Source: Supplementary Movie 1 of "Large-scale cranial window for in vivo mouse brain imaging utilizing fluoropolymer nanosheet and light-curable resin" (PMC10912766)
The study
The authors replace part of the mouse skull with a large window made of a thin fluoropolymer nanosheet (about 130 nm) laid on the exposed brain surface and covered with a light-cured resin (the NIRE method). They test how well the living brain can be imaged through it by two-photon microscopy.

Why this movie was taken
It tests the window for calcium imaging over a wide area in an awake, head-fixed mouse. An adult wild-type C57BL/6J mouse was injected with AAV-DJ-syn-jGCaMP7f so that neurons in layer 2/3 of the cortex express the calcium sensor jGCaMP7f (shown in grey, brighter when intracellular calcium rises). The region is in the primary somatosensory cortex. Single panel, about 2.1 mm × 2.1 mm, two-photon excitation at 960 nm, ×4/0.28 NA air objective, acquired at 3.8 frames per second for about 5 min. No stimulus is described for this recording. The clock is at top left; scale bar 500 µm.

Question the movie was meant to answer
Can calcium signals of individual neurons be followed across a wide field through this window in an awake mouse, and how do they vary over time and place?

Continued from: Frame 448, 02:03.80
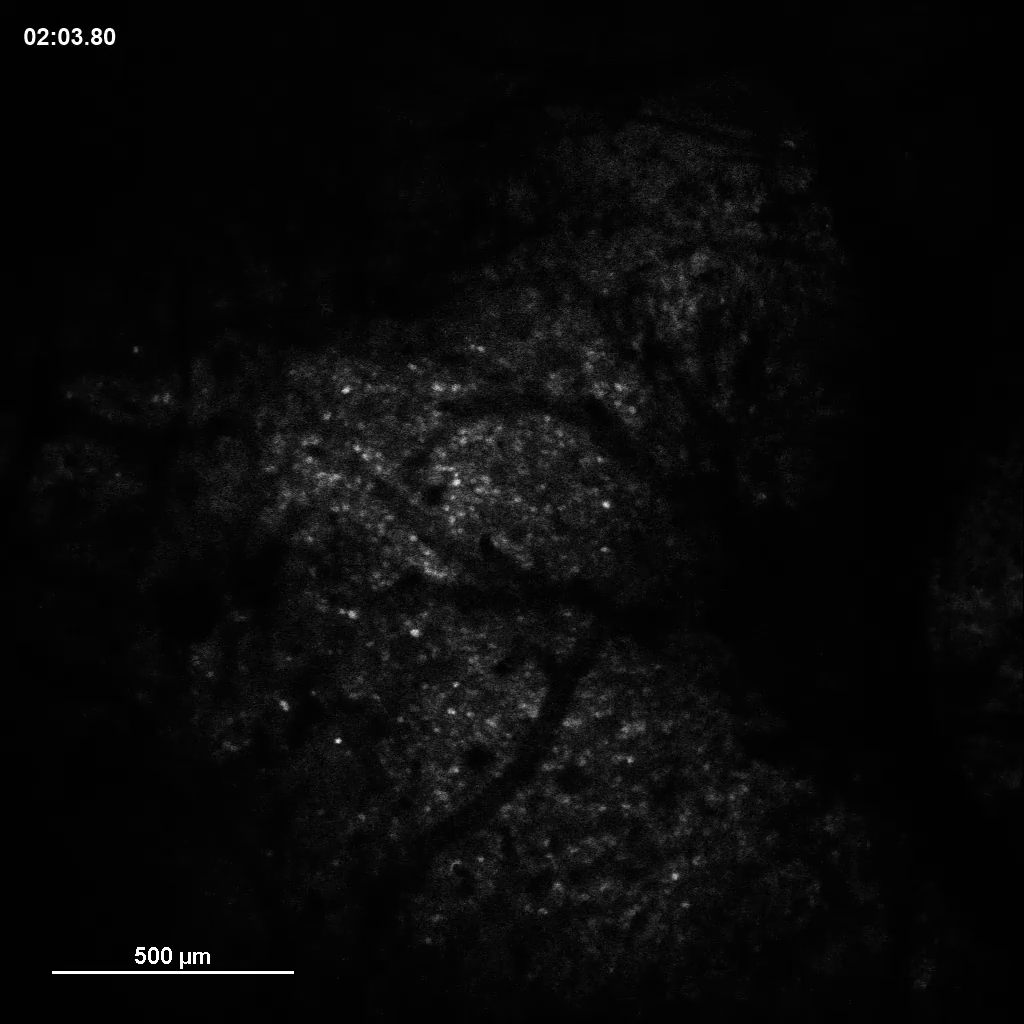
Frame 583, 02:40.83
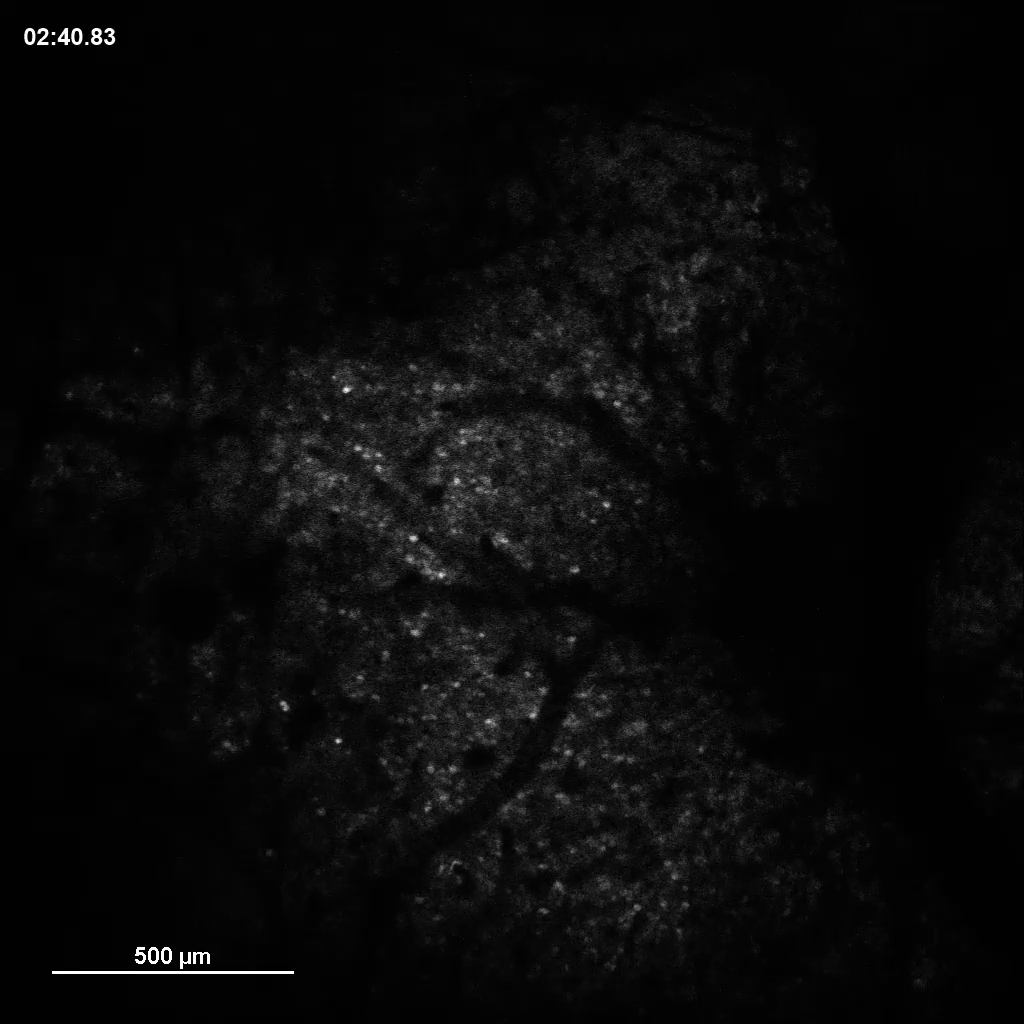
Layer 2/3 neurons keep switching in and out of activity on their own schedules, and some return after quiet spells. The soma on the far side of the arched patch is bright at 124 s, weakens steadily through 130 and 142 s, is barely visible at 148 s and is back by 155 s. Its spiking probably paused long enough for calcium to be cleared, then resumed as synaptic drive recovered. Two close members of the inner arch cluster behave differently: one builds up from 120 s to a peak near 142 s, while the other is dark until it jumps at 139–142 s and has lost half its signal by 148 s. Their overlap at 142 s is therefore brief and could be chance.

The brightest cell below the central vessel holds through 130 s, then fades, while a soma above and left of the arch strengthens from 148 s. By 161 s, two cells beside the diagonal vessel also stand out. Main vessels stay put, the field as a whole hardly changes, and neighbours rise and fall in opposite directions, which favours cell-specific spiking over one focal shift. The isolated lower-left cell remains bright with small repeated rises.

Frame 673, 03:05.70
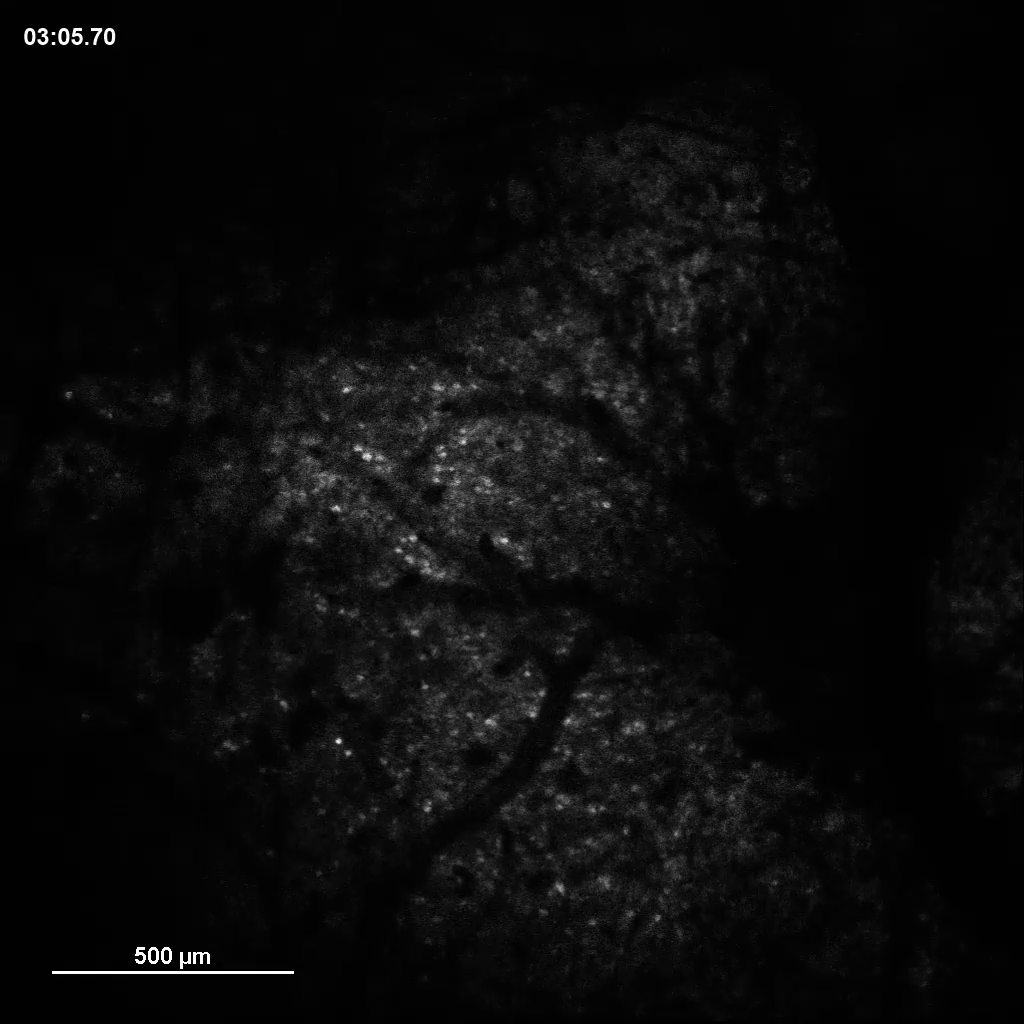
Layer 2/3 neurons first continue to fire one by one, then enter a new population bout at about 183 s. Before it, the soma across the arched patch is bright at 165 s, weakens at 169 s and brightens again in two steps by 181 s, probably a pause followed by renewed spikes. A cell at the inner left edge of the arch brightens at about 167–170 s and is still bright at 177 s, and two below the central vessel stand out at 177 s before fading. These offset courses suggest differing synaptic input. The isolated lower-left cell rises and falls slightly every few seconds, and its neighbour emerges at about 176 s and again more strongly by 186 s, while the nearby pair fades.

From about 183 s the neuropil brightens across the whole field by 186 s, by about a tenth near the centre and up to about a quarter toward the dim edges. Several somata along the diagonal vessel rise with it, so they probably take part in a wide recruitment rather than a purely local one. The descending vessel broadens by about a tenth over the same seconds. Arousal or movement could link all of these, and a slight displacement may add to them.

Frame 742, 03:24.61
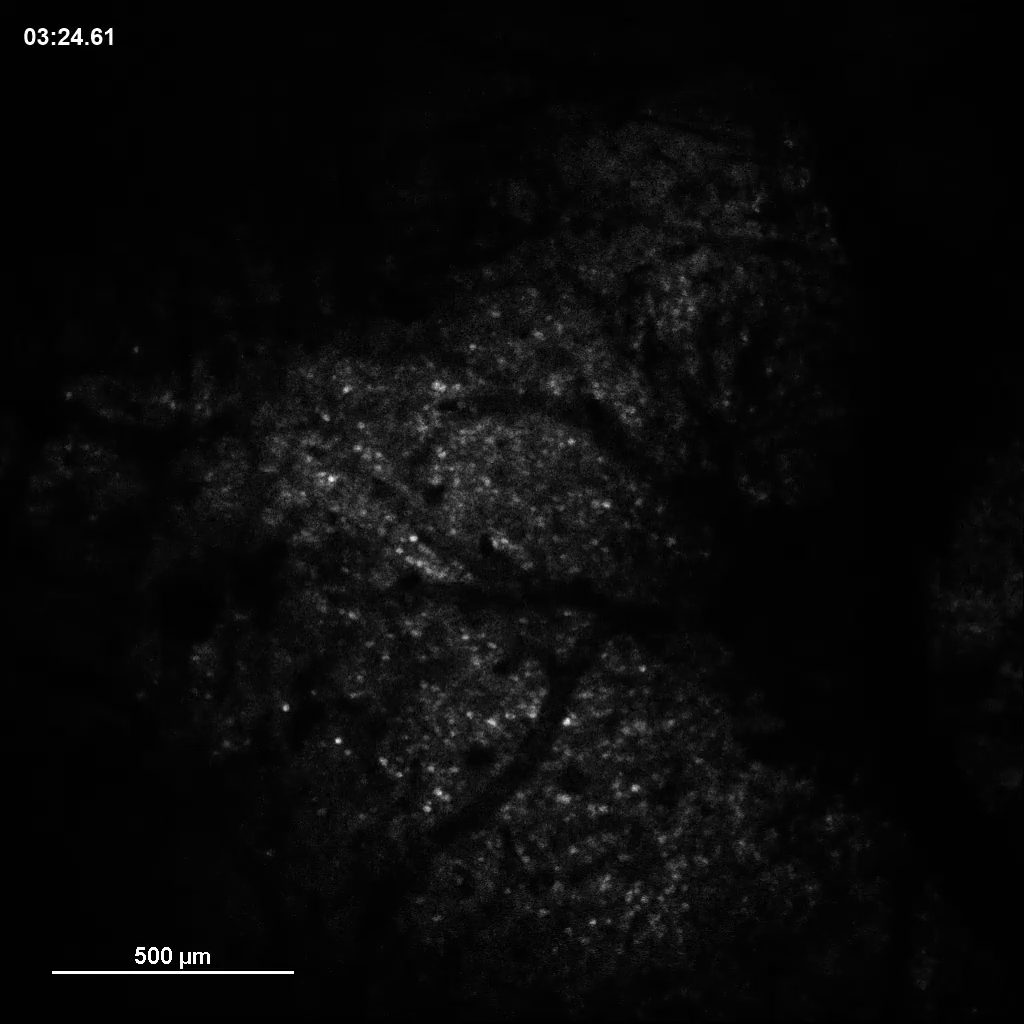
The layer 2/3 bout that began near 183 s grows into a large recruitment and then decays. It is not simultaneous everywhere: the lower and far edges of the labelled field peak near 189 s, while the tissue in and around the arch peaks near 193–194 s, when many somata on both sides of the central vessel brighten and few lose signal. Drive arriving in more than one wave, perhaps with movement or arousal, would give this order. The lower descending vessel also widens until about 190 s and is clearly narrower by 195 s, so dilation that reverses, or a change in depth, runs alongside and may sharpen some cells.

Cells leave the bout separately. The group along the diagonal vessel has faded by roughly half by 195–199 s. A close pair above the arch's left end jumps at 191–195 s and then declines, while a cell at the diagonal vessel's lower end rises at 196–201 s. One against the descending vessel strengthens through 202 s and stays bright. The isolated lower-left cell persists as its neighbour fades over about ten seconds, and another cell up and to its left brightens by 205 s, probably in its own burst.

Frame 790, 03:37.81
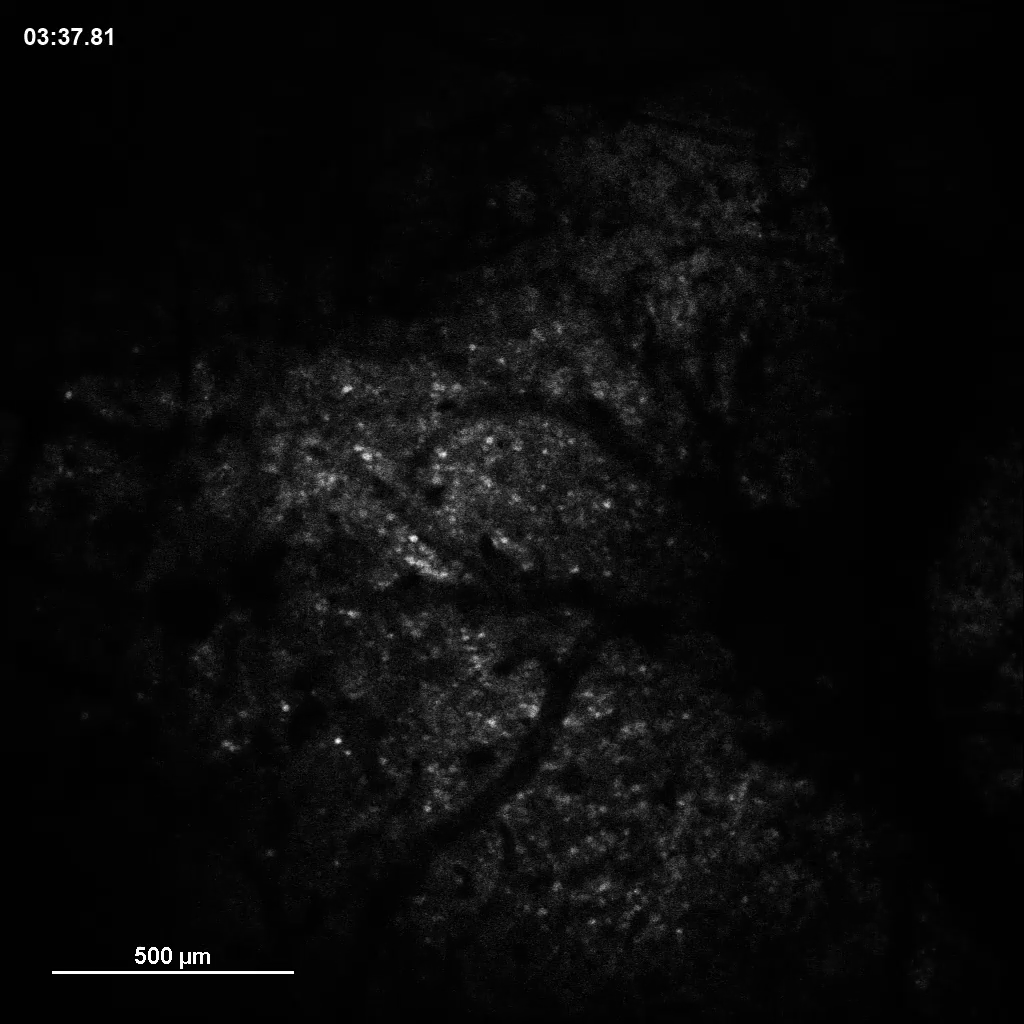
Individual layer 2/3 neurons start and stop on separate schedules while the earlier bout fades, until another population bout begins near 216 s. The soma against the descending vessel loses about half its gain between 207 and 211 s and most of it by 218 s, as expected when spiking wanes and calcium is cleared. A neighbour of the isolated lower-left cell rises at about 207–210 s and then fades by 218 s, a burst beside a cell that stays bright. Across the arched patch, the recurrently active soma jumps at 211–213 s.

Between about 216 and 218 s, somata along the diagonal vessel, inside the arch's left side and below the central vessel brighten together, and the neuropil rises by roughly a tenth across the whole labelled field. Many cells gain signal and very few lose it, so shared drive explains this better than a change in depth, which should swap cells in and out. The upper descending vessel broadens slightly at the onset, as it might with arousal-linked dilation or a small brain movement; which of these the mouse's behaviour caused cannot be seen.

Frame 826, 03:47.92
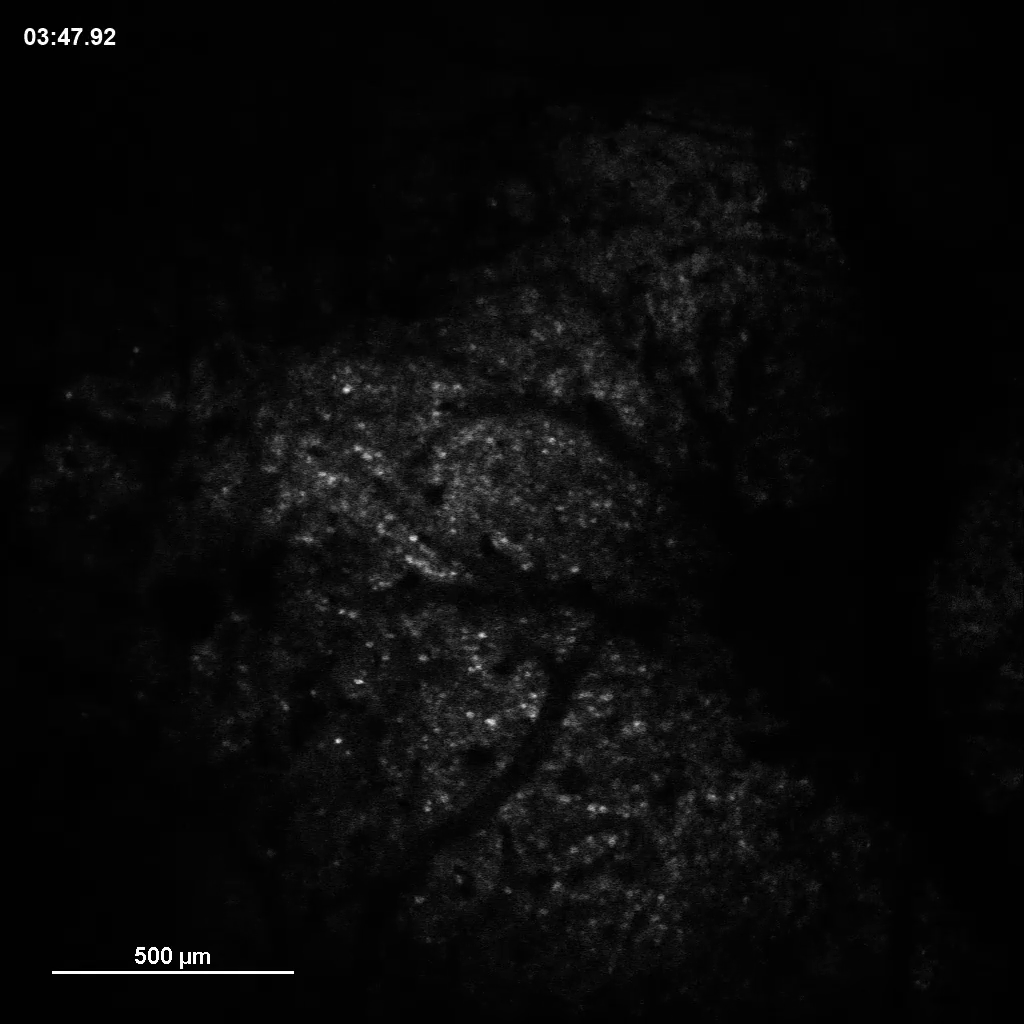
The layer 2/3 bout of 216–218 s gives way to slow, cell-by-cell decay while other neurons join late. Somata inside the arch's left side and along the diagonal vessel fade gradually, without the abrupt loss that refocusing would give, and one bright soma at the diagonal vessel's lower end remains strong. Below the central vessel and against the descending vessel, several somata reach their peak only at 221–228 s, so some cells keep firing, or start, after the shared drive has passed its maximum. Fluorescence over the whole field falls back most of the way by 228 s.

Neurons near the isolated lower-left cell show separate activity too. The cell up and to its left, bright at 218 s, weakens through 220–221 s and has lost nearly half its signal by 223.5 s, as expected when spiking stops and calcium is cleared. Another, roughly 130 µm above the isolated cell, is dark at 221 s, emerges between 223 and 227 s and is bright at 228 s, the start of a burst. The isolated cell stays visible between them.

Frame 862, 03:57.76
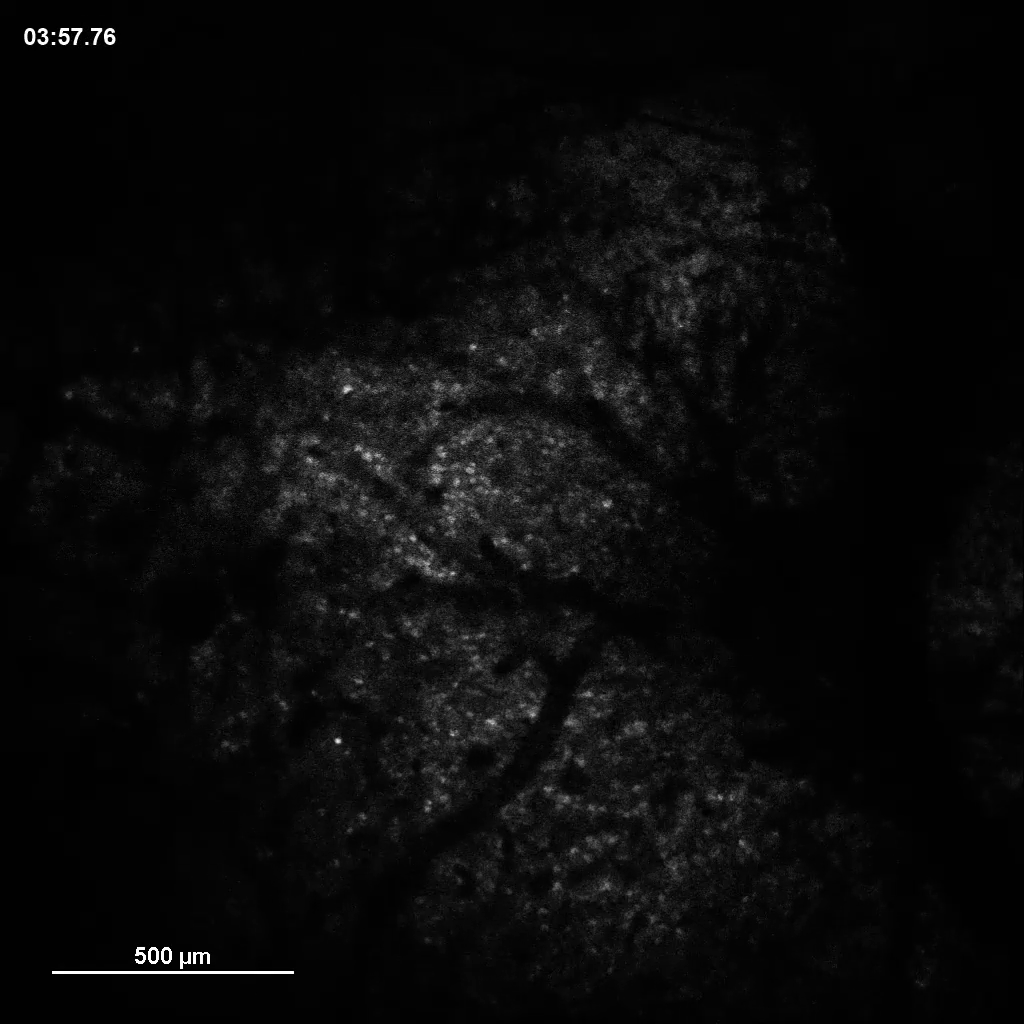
Layer 2/3 first quietens, then enters another population bout near 236–237 s. The signal left from the previous bout declines through 233–235 s, including in somata below the central vessel, and the cell above the isolated lower-left one fades smoothly to half its brightness by about 236–238 s, as calcium from its burst is cleared. The isolated cell stays bright throughout.

Within about two seconds from 236.5 s, many somata inside the arch, along the diagonal vessel and above the arch gain signal, the neuropil rises by roughly 10–20% across most of the labelled field, and few cells lose signal. A soma just above the arch and one across the arched patch show it most sharply: both are dim at 236.7 s and prominent at 238 s, a rise fast enough for calcium entry. The descending vessel and its side branch look darker and about a tenth broader at the same moment. A brief dilation or movement linked to arousal would fit both, and it could hide some cells below the central vessel, where the neuropil gains least. Repeated displacement alone is a weaker explanation, because it should remove as many cells as it reveals.

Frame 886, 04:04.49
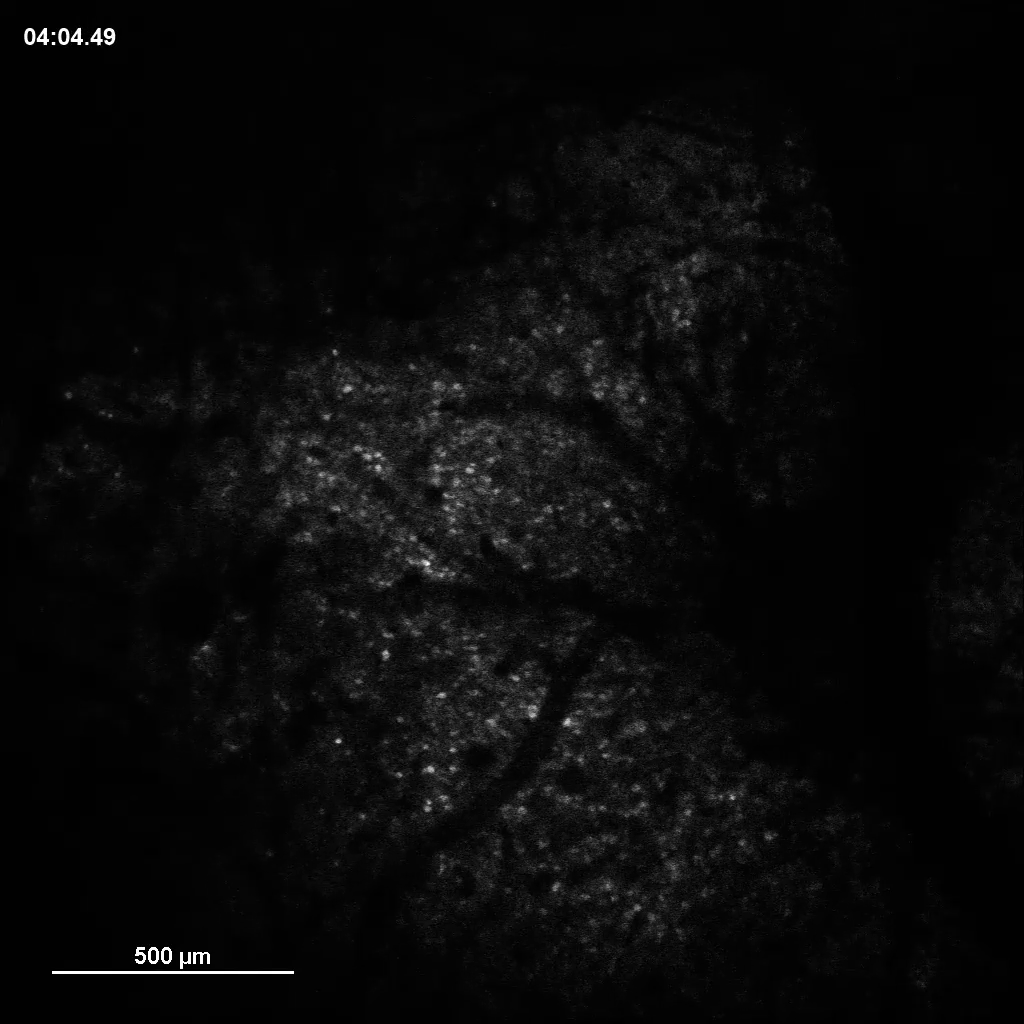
The layer 2/3 bout peaks near 239 s and decays, while neurons hand activity on with staggered starts. The soma just above the arch peaks at about 239 s and has lost half its gain by 241 s, a short burst that clears faster than in most cells here. The cell across the arched patch peaks near the same time and weakens more slowly, and cells inside the arch follow: one is dimmer by 244.5 s while another holds its signal.

Later onsets are separate. A small bright spot, perhaps two touching somata, emerges below and left of the central vessel after 239 s and is strong by 244 s, while a cell at the diagonal vessel's lower end rises from about 240 to 244 s. Because their neighbours change less, new spiking is likely.

From about 241 s, several somata around the descending vessel also brighten as its shadow narrows from its width at 237 s. Receding dilation or slight refocusing probably adds to that gain, but far more cells rise than fall, so fresh firing probably contributes as well, including in the cells against the vessel.

